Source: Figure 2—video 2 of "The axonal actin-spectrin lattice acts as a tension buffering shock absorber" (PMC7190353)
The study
The authors pull on single axons of chick dorsal root ganglion neurons, grown in culture on glass, with a thin etched optical fibre used as a cantilever. They measure force and strain, and test how different parts of the cytoskeleton contribute to the response.

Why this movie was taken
It accompanies the basic stretching experiments. The cantilever (10–20 µm thick) pulls the axon sideways at its mid-point, holding it slightly off the glass; here an already stretched axon is released from it. The round object against the axon at mid-length in the first frame is presumably the cantilever tip seen end-on. No drug is mentioned; the axon is probably untreated and 2 days in culture, but the caption does not say. Single panel, greyscale transmitted light, no fluorescent marker. Experiments were done at room temperature (25–26 °C). The printed clock runs from 0.0 to 14.9 s, with about 0.1 s between distinct frames. Scale bar 20 µm.

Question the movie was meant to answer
What happens to the shape and length of a stretched axon once the cantilever lets go of it, and over what time?

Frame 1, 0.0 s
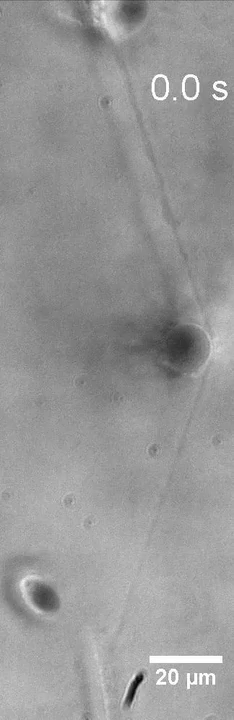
A single sensory axon is being held under tension, pulled sideways into a shallow V. Its two limbs run nearly straight from the cantilever tip at mid-length to a cell body or cluster at one end and a broader, probably adherent process at the other. A slack axon would sag or curve, so the straight limbs indicate that both are carrying load. By my rough estimate, the bent path is about 5% longer than the straight line between the visible ends; the true strain depends on the unknown rest length.

From other work, an axon contains a core of crosslinked microtubules and neurofilaments, surrounded by a membrane skeleton of actin rings joined by spectrin tetramers. Actomyosin contractility helps keep axons under resting tension. Spectrin can unfold under load and crosslinks can detach and rebind, so stretch may be stored elastically, dissipated viscously, or left as slack. None of these molecules is visible here, where contrast comes from refractive index.

Release removes the external load, so the recoil will test how much extension is recoverable and how quickly. The upper limb shows slight irregularities in thickness, perhaps organelles or mild varicosities, but no break. The axon is still against the tip, so recovery has not visibly begun.

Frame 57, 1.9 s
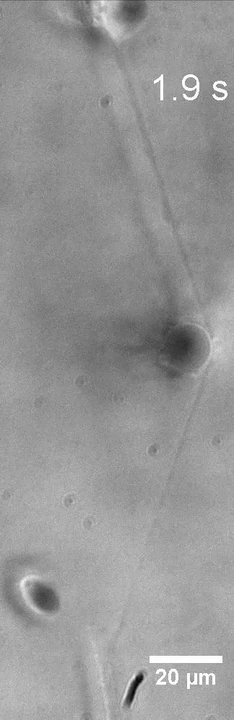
The axon is still loaded and has not begun to recoil: over these 1.9 s the cantilever tip stays in place, and both limbs remain straight up to it. The stretched path therefore keeps the same length within what can be resolved. The attachments at the two ends do not visibly slip, so they are bearing the pull. The small thickness irregularities along the upper limb vary no more than neighbouring frames do, which gives no sign of beading or local thinning.

Constant shape does not mean constant force. From other work, axons held at a fixed extension lose tension over seconds to tens of seconds as crosslinks detach and spectrin repeats unfold. That could be happening here unseen, because a straight limb shows only that some tension remains, not how much. This interval serves as the baseline, so the recovery time should be counted from release, not from the start of the clock.

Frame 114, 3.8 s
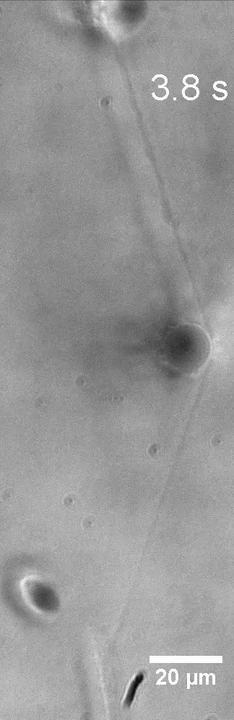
The axon stays loaded and has not begun to recoil: its two limbs still run straight to the cantilever tip, and neither end attachment has visibly slipped. The upper limb shows faint waviness, but this comes and goes between neighbouring moments without growing, so it is no sign of buckling, beading or slack.

The axon has now borne the load for at least 3.8 s without visible yielding. Because the tip and the anchored ends together fix the path length, however, the cytoskeleton could be relaxing internally without changing the axon's outline. Any crosslink turnover or spectrin unfolding during the hold would lower the tension, but transmitted light cannot show that. What the straight limbs do suggest is that the axon has not relaxed far enough to go slack. How much of the extension is stored elastically remains untested until release.

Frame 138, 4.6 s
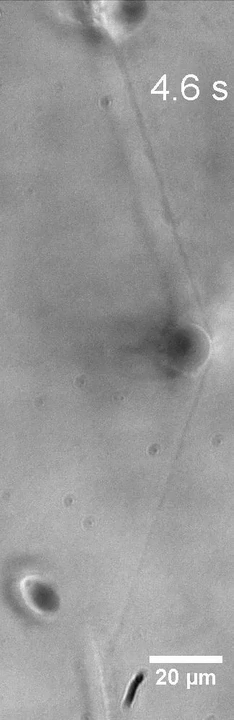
The axon is still loaded at 4.6 s and has not begun to recoil. Both limbs still run straight to the cantilever tip, the bend at mid-length has not become shallower, and neither end attachment has slipped. The axon therefore still holds its stretched path length. The slight waviness and uneven thickness of the upper limb remain within the variation between neighbouring moments, with no growing beads or slack.

The one possible change is at the contact: the tip's rim looks less complete in this last frame, while its leading edge against the axon stays in place. The cantilever may be starting to move up or down, which would precede release, but a small focus change would look the same. If it is moving, the axon has not yet responded by changing shape, so its recovery clock has still not started. Any relaxation of crosslinks or spectrin during the hold remains invisible here.

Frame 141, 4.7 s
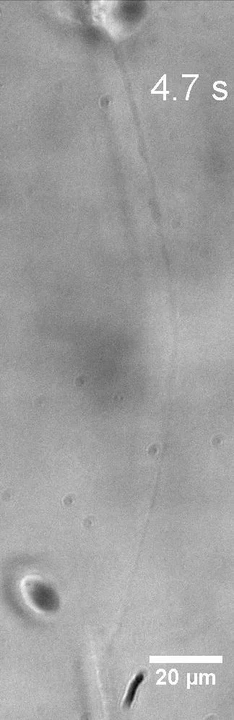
The axon has come free and begun to recoil: within this 0.1 s, the cantilever leaves the contact and is now only a blurred shadow well behind the axon. The sharp V becomes a smooth bow, with mid-length moving back about a third of the way toward the line between the ends, from roughly 26 to 17 µm away. The path's excess over that line falls from about 5% to 2.4%, so about half is gone in one step, although out-of-plane bending could hide some length.

Both ends stay attached, but they also give. The cell body has already moved about 0.3 µm away from the axon, and the distal process shifts roughly 0.7 µm sideways, against the former pull, though changing focus makes that second shift less certain. The anchors were therefore probably strained by the load too.

Such a rapid first step fits elastic recoil of the cytoskeleton, probably too fast to need motor-driven contraction. Fluid drag alone should delay a thin axon under nanonewton tension by only about ten milliseconds, so the remaining bow probably reflects low tension and unrecovered length. However, the exact release moment is unknown and flow from the withdrawing fibre could contribute. The recovery clock starts between 4.6 and 4.7 s.

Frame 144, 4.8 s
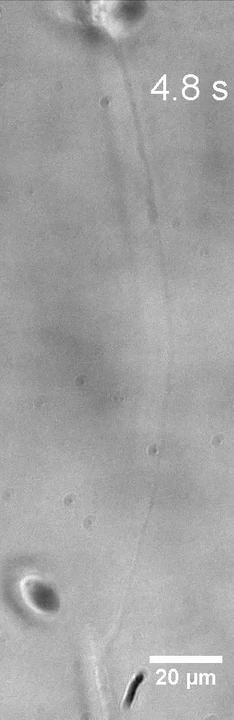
The axon keeps recoiling, but much more slowly: mid-length moves back only about another 1 µm, to roughly 15-16 µm from the line between its ends, compared with about 9 µm in the previous step. The bow stays smooth and both ends remain attached; the distal process eases back a little further, while the cell body barely moves. The path's excess over that line falls from about 2.4% to 2.1%, so the axon is still shortening rather than merely going slack.

A fast step followed by a slower one is what a viscoelastic cable would do. Elastic elements probably shorten first, then the rest is held back by internal friction, perhaps crosslinks sliding or rebinding and spectrin refolding. Two intervals cannot establish a time constant, though, and flow may contribute as the cantilever's shadow fades further.

The limb next to the cell body stays dark, while mid-length is faint. Shortening at constant volume would thicken the axon by only about 1% at most, so this is more likely a change in height relative to focus, which also makes the length estimate uncertain.

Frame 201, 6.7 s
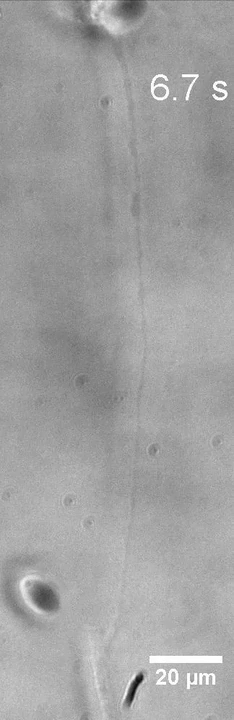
The axon is still shortening on its own, now as a slow creep. Over these 1.9 s, mid-length moves from roughly 15-16 to 8-9 µm from the line between its ends, and the path's excess falls from about 2.1% to 0.7%. The bow flattens smoothly without waves, so the axon takes up its length rather than buckling as slack. The sideways movement slows steadily, from about 7 µm/s in the first 0.3 s to under 3 µm/s at the end, with no plateau yet.

The cell body is recoiling as well. It has now moved back about 1 µm along the axon's direction, away from the former pull, without detaching. The stretch had therefore probably dragged and strained this anchor, which springs back as the axon's tension falls. Its retreat pulls part of the bow straight, so not all the lost excess is shortening of the axon itself.

Fluid drag should fade within milliseconds and flow from the fibre soon after release, so friction inside the axon and its anchors probably sets this pace. Elastic elements may be pulling against crosslinks that must detach and rebind, while stretched spectrin repeats refold. Motor-driven contraction could add to this, but in fly motor axons rest tension rebuilds over about 7 minutes after slackening (PMC5660205).

The thickenings nearest the cell body persist and shift about 2 µm toward it without new beads, consistent with retraction.

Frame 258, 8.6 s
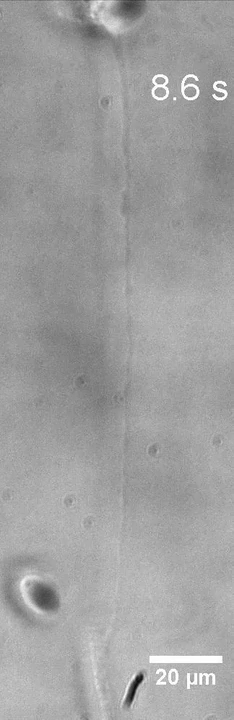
The axon keeps shortening and is now close to the straight line between its ends. Over 1.9 s, mid-length moves from roughly 8-9 to 4-5 µm from that line, without a jump or plateau. The path's excess falls from about 0.7% to perhaps 0.3%. The sideways drift, about 2 µm/s on average, is slower than before. Because excess length varies with the square of the offset, shortening itself is slowing faster still, as expected when stored tension runs down against internal friction. Probable sources remain crosslink turnover and spectrin refolding, perhaps with some motor activity.

The cell body creeps back only about another 0.2 µm, so its own recoil is nearly finished, while the distal process no longer shifts clearly. The two ends thus remain attached and are settling along with the axon.

Most of the added length has been recovered about 4 s after release, so little of the stretch appears permanent so far. The middle is now nearly straight, with the remaining bend mostly near the two attachments. Slight kinks beside the larger thickening near the cell body may reflect low tension, but they do not grow into buckles. The axon's contrast also changes, so its height is probably shifting and could hide a little length.

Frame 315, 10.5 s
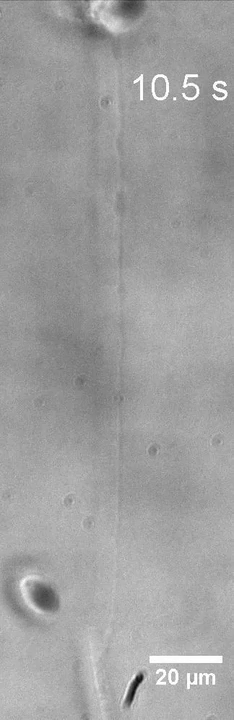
The axon has regained almost all of its pre-release excess length and is now settling. Mid-length moves only about another 2 µm in 1.9 s, to roughly 2.5 µm from the line between its ends, so the sideways drift has slowed to about half its pace in the previous interval. The path's excess falls to little more than 0.1%, close to what such a faint outline can measure reliably.

The cell body no longer moves measurably, so this anchor has essentially finished springing back. The bend near the broad distal process eases, so that segment is also taking up its length. The small undulations beside the larger thickening persist without growing into buckles or new beads. This argues against much residual slack and fits largely reversible deformation, with the remaining stored tension working against internal friction, probably crosslink turnover and spectrin refolding.

Once the axon is nearly straight, its shape says little about force: tension could keep recovering, perhaps with help from actomyosin, without visible movement.

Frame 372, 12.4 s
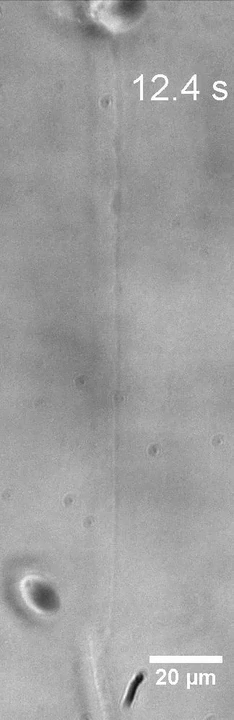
The axon is still tightening, in the last slow stage of its recovery. Over 1.9 s, mid-length moves back another 1 µm or so, to about 1.5 µm from the line between its ends, which both remain attached. In a nearly straight axon, this sideways step needs less than 0.1 µm of shortening, so the bow reveals length changes too small to measure along the faint outline. A shift of the cell body by 0.1-0.2 µm, at the limit of what can be measured here, could by itself account for such a step.

Since about 4.8 s, the offset has halved roughly every 2 s. That fits a stretched elastic element relaxing against internal friction, probably through crosslink rebinding and spectrin refolding. A constant tension working against fluid drag would give the same decay, but by my estimate it would need only a few piconewtons, whereas cultured axons typically carry about 0.5-1 nN at rest (PMC5478281). So either the tension is very low or friction inside the axon dominates. Actomyosin could still contribute.

The thickenings near the cell body remain nearly in place along the axon, without new beads or growing buckles, so there is little sign of residual slack or damage. Changing contrast still leaves height uncertain.

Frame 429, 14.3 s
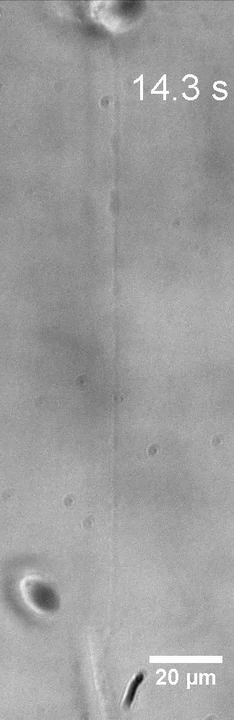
The axon has almost finished recovering and is now nearly straight between its two ends. Over 1.9 s, mid-length drifts back only about another 0.5 µm, barely above the uncertainty of its faint outline, leaving an offset of roughly 1 µm. So close to straight, that needs only about 0.02 µm of shortening. The cell body and distal process stay where their recoil left them, and the thickenings stay in place without new beads or buckles.

About 9.6 s after release, essentially all the visible excess length is gone, so the deformation was largely reversible in length. The continued slowing fits weak elastic tension working against internal friction, probably as crosslinks rebind and spectrin refolds. An axon strongly pulling itself shorter should reach the straight line more abruptly, so its relaxed length may be close to the distance between its attachments, although drag or contact with the glass could also slow this approach. Whether resting tension has recovered, or actomyosin is helping, cannot be read from shape alone.

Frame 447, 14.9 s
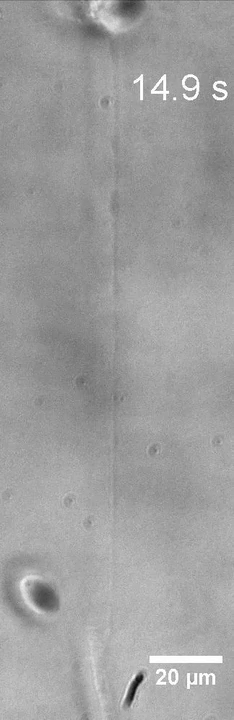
The axon does not visibly change over these last 0.6 s. It stays nearly straight between its two ends, and any further drift at mid-length is within the uncertainty of its faint outline. The thickenings neither move along the axon nor grow into beads, so there is still no sign of slack or damage.

Seen as a whole, the axon recovered essentially all its visible excess length within about 10 s of release. It took up about half of that in the first 0.1 s and nearly 60% within 0.2 s; the remaining excess then halved roughly every second or so, because length varies with the square of the offset. This fits a viscoelastic solid: probably an elastic cytoskeleton shortening quickly, then working against slower crosslink rebinding and spectrin refolding.

The ends stayed attached but were not rigid. The cell body recoiled about 1.3 µm along the axon's direction, mostly in the first 2-4 s. Since this lengthened the line between the ends, the axon itself probably shortened by about 4%, not the full 5%.

The movie cannot separate these elements from an actomyosin contribution. Nor does recovered length show that resting tension, or the molecular state before the stretch, has been restored.

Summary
An axon behaves as a tensioned cable, with a microtubule and neurofilament core inside an actin-spectrin skeleton. This movie tests how much of an imposed stretch such a cable gives back. From 0.0 to 4.6 s the cantilever held the axon in a straight-limbed V, its path roughly 5% longer than the line between its ends. Neither attachment moved during the hold.

Release came between 4.6 and 4.7 s. The axon became a smooth bow and had lost about half its excess length by 4.7 s, nearly 60% by 4.8 s. It then shortened more slowly: mid-length lay 8-9 µm from the straight line at 6.7 s, 2.5 µm at 10.5 s and about 1 µm at 14.3–14.9 s. No growing slack, buckling or beading developed. The ends stayed attached but recoiled too: the cell body moved back about 1.3 µm along the axon's direction, most of it by 6.7–8.6 s, and the distal process shifted sideways by about 1 µm soon after release.

This fits a viscoelastic solid, in which elastic elements shorten quickly and then pull against internal friction. Crosslink rebinding and spectrin refolding are probable contributors from other work. Actomyosin may help, but none of these molecules is visible here.

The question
Once let go, the axon springs from a V to a bow within about 0.1 s, then shortens until it is nearly straight, losing essentially all its visible excess length in about 10 s. After 4.8 s its sideways offset roughly halves every 2 s, so its excess length halves about every second. The frames at 4.6, 4.7 and 4.8 s show the fast step; 6.7, 10.5 and 14.9 s show the slow one.

The movie answers the question clearly for shape and time course, but only partly for length. The cell body's recoil lengthened the line between the ends by nearly 1%, so the axon itself probably shortened by about 4%. The unstretched axon is not shown, height changes may hide some length, and this is one axon. Force recovery cannot be seen.

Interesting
1. The axon approaches the straight line gradually instead of snapping taut. Its relaxed length may nearly equal the distance between its attachments, leaving little tension at the end. Confidence is low, because drag near the glass could also slow it, although plain fluid drag would set this pace only if tension were a few piconewtons, far below the 0.5-1 nN usual in cultured axons (PMC5478281). Pulling again at different delays would measure the remaining tension, and blebbistatin would test the motor contribution.

2. The axon recovers in two phases, about half quickly and half slowly. The two phases could reflect different cytoskeletal elements. Confidence in the two phases is fairly high, but low in their cause, and flow from the fibre may inflate the first step. By contrast, fly motor axons returned to their original length after 30 minutes of stretch first buckle, then straighten within about 5 minutes (PMC5660205); the brief hold here may be why no buckling appears. Faster imaging with tracer beads, varied hold times, and spectrin knockdown or microtubule drugs would separate these.

3. The cell body acts as a soft anchor, springing back as the load comes off. The thickenings near it move about 4 µm toward it over the whole recovery, partly carried by that recoil and partly by the shortening axon. Confidence is fairly high for both movements, moderate for the amounts, and low for whether the thickenings are organelles or varicosities. Strain calculated from the axon's path alone would therefore include some give at its ends. Labelled mitochondria, tracked in three dimensions together with the cell body, would show whether strain recovers evenly along the axon.

